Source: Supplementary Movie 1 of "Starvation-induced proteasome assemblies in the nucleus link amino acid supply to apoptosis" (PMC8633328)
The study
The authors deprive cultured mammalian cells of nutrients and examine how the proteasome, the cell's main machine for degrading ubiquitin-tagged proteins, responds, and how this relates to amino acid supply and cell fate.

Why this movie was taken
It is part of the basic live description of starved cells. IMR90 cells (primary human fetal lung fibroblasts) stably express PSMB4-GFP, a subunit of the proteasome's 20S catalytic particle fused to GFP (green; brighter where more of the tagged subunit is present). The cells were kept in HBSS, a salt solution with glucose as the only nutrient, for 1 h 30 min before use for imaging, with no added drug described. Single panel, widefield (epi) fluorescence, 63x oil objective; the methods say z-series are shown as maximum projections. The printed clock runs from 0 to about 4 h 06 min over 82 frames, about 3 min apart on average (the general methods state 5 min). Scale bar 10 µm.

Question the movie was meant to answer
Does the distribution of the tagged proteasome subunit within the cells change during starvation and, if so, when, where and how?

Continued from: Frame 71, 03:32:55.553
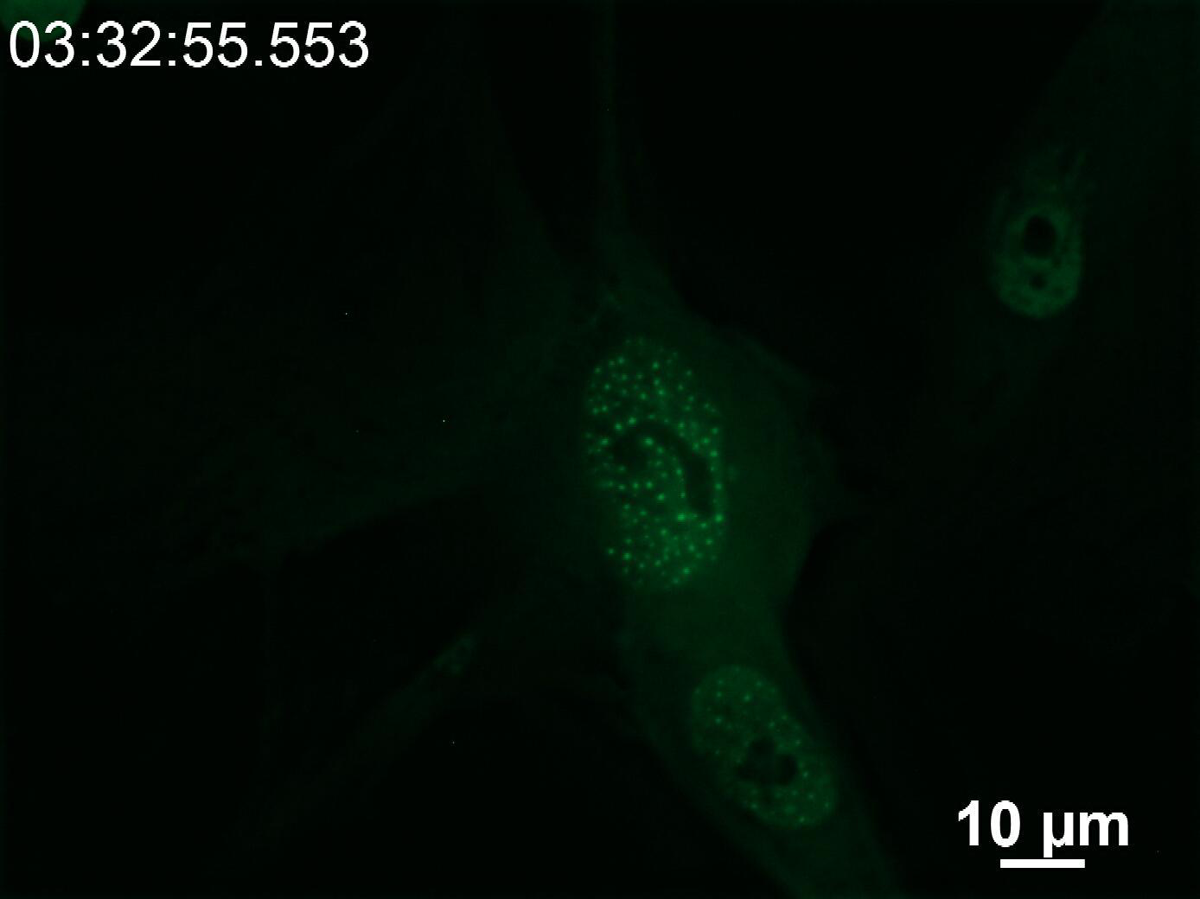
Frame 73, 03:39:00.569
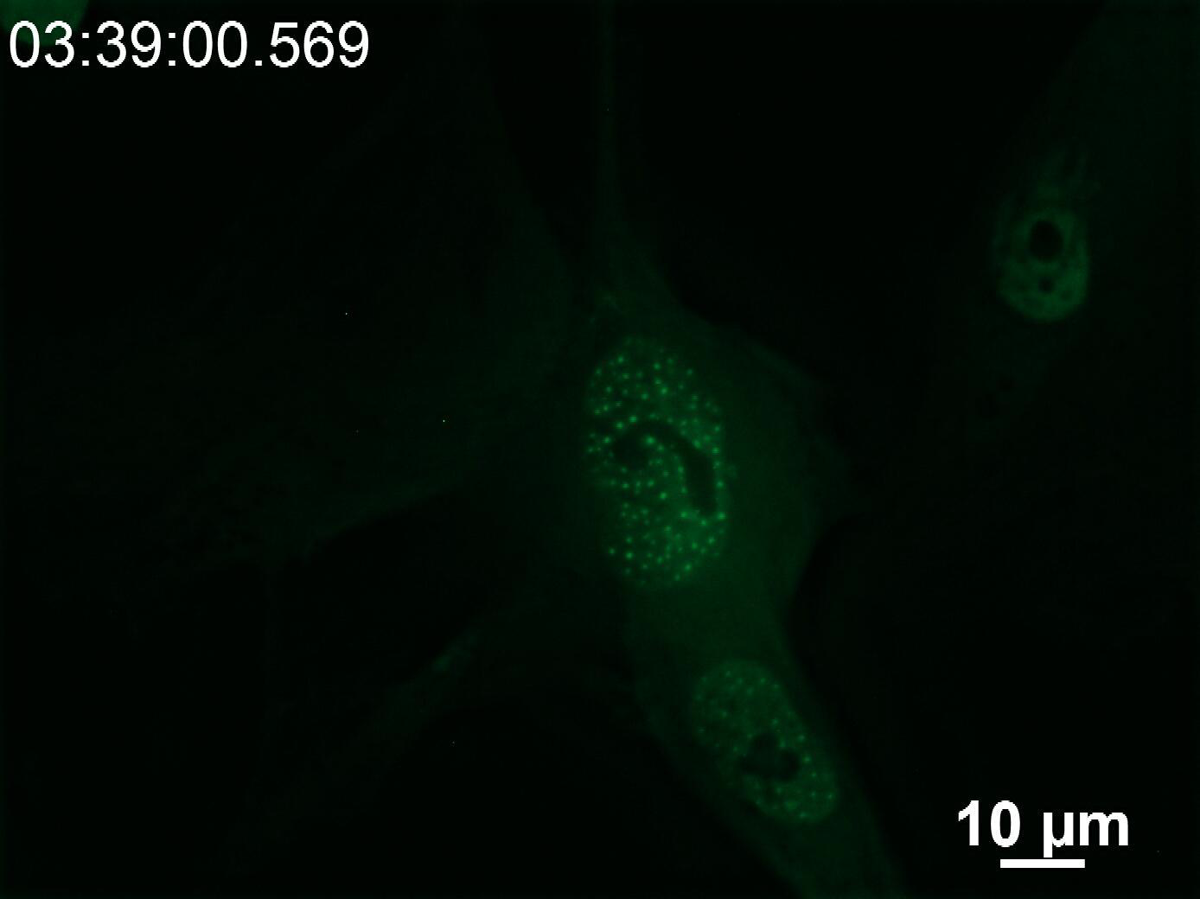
The proteasome arrangement does not visibly change over these six minutes, but the short interval shows how durable single foci are. In the central nucleus, many PSMB4-GFP puncta can be matched one to one, including the focus in the bend of the nucleolus and the pair near its far tip. They therefore persist as individual bodies for minutes, rather than dissolving and reforming elsewhere, although subunits may still exchange within them. Their small displacements relative to one another again fit confinement by chromatin or fixed attachment.

The lower nucleus shifts by less than a micrometre and keeps its sparser foci. They look softer and fainter now, but the central foci soften too, so a slight focus change is likelier than dissolution.

The right-hand nucleus also moves slightly and keeps its proteasomes diffuse, just over 5 h into starvation. No matching cytoplasmic foci appear around the responding nuclei.

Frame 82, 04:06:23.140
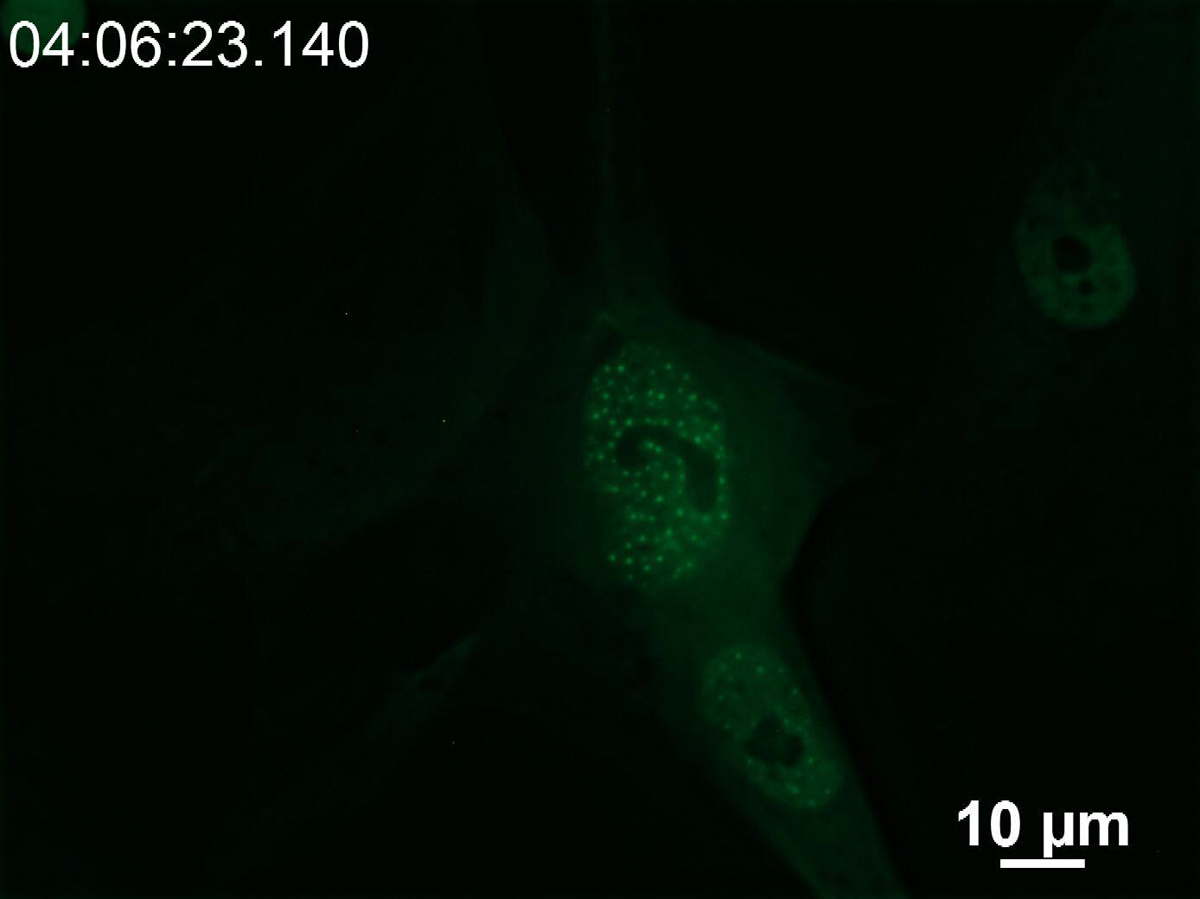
The responding nuclei hold their proteasomes in foci to the end of the recording, about 5 h 35 min into starvation. The central nucleus keeps its dense set of small PSMB4-GFP foci outside the curved nucleolus, without obvious coarsening or dispersal, more than three hours after most formed. The lower nucleus shifts about 2 µm further toward it, and its foci become fewer and less distinct. Its nucleoplasm does not dim, so bleaching is a poor explanation. Defocus or more signal from a thicker cell probably hides some foci, but partial release of proteasomes cannot be excluded.

The right-hand nucleus moves about 4 µm, and its well-defined part becomes broader and rounder. Its folded end does not recover, and remains a dim, ridged zone beyond the nucleolus. The nucleus is probably still being reshaped by the cytoskeleton or partly out of focus there. Its proteasomes remain diffuse and dimmer.

The central cell's margin draws into a pointed projection as its concave edge pulls inward slightly, so motility continues. Overall, redistribution is nuclear, staggered and incomplete across cells; without a fed control, starvation is the likely trigger but not proven here.

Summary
PSMB4-GFP reports the proteasome's 20S core, which degrades ubiquitin-tagged proteins and so helps recycle amino acids. At clock 0, after about 1 h 30 min in HBSS, these fibroblasts hold it mostly in the nucleoplasm, largely outside nucleoli, with a weaker diffuse cytoplasmic pool. From about 18 min the central nucleus gathers its proteasomes into small foci. These reach roughly seventy by 1 h, mostly by 42-48 min, while the nucleoplasm between them dims and the whole-nucleus signal holds steady, as expected if existing subunits are recruited. The foci then increase slowly and last to 4 h 06 min without general coarsening, although two neighbours fuse at about 1 h 46-1 h 50. A lower nucleus forms fewer foci from about 1 h 37-1 h 43, peaks near 2 h 53 at about forty-five and looks less distinct at the end. The right-hand nucleus stays diffuse throughout. Cells also keep moving: the lower nucleus comes about 12 µm closer to the central one between 1 h and the end. Ubiquitin-driven condensation with RAD23B is the mechanism reported for amino acid starvation (PMC11911490), but GFP alone does not show it here.

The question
Yes: in two nuclei, tagged proteasomes move from a diffuse nucleoplasmic pool into many small foci outside nucleoli. No matching cytoplasmic foci form. Frames 0 and 01:00:50 show the change in the central nucleus, 02:41:12 shows the second responder, and 03:32:55 and 04:06:23 show persistence. Onset is about 1 h 50 min after starvation began in one nucleus and about 3 h 10 min in the other, while a third never responds by about 5 h 35 min. The movie answers where and when clearly for these few nuclei, but how only partly. It lacks a fed control. Early dimming and later brightening as the central cell narrows limit intensity comparisons, and GFP cannot show proteasome assembly or activity.

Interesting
First, nuclei sharing the same medium and illumination differ in onset and focus density. This could reflect cell-specific thresholds in amino acid reserves or ubiquitinated substrate. The difference is clear; its cause is a guess. Amino acid replenishment is reported to dissolve such foci (PMC11911490). Follow many fed and starved cells with a ubiquitin or mTORC1 reporter, and ask whether the reporter predicts each cell's onset.

Second, most foci stay small and keep their neighbours for minutes, yet two that meet merge into one brighter body. In a companion movie of starved HCT116 cells, a bleached focus regains roughly half its signal in about a minute, so proteasomes exchange within lasting foci. Together these favour liquid-like condensates, perhaps kept apart by chromatin. I am confident of the merger and the stability, less so of what confines the foci. Use particle tracking with labelled chromatin, before and after loosening it, and count mergers.

Third, the central nucleus's nucleolus, seen as a PSMB4-GFP-poor region, begins with two arms, but by 02:41:12 the shorter arm looks more compact and the whole forms a hook, while the nucleus itself becomes shorter. Reduced rRNA synthesis during starvation might remodel it, but nuclear rotation, compaction or focus could explain it; confidence is low. Image a nucleolar marker in 3D alongside nascent rRNA labelling, with and without amino acids.

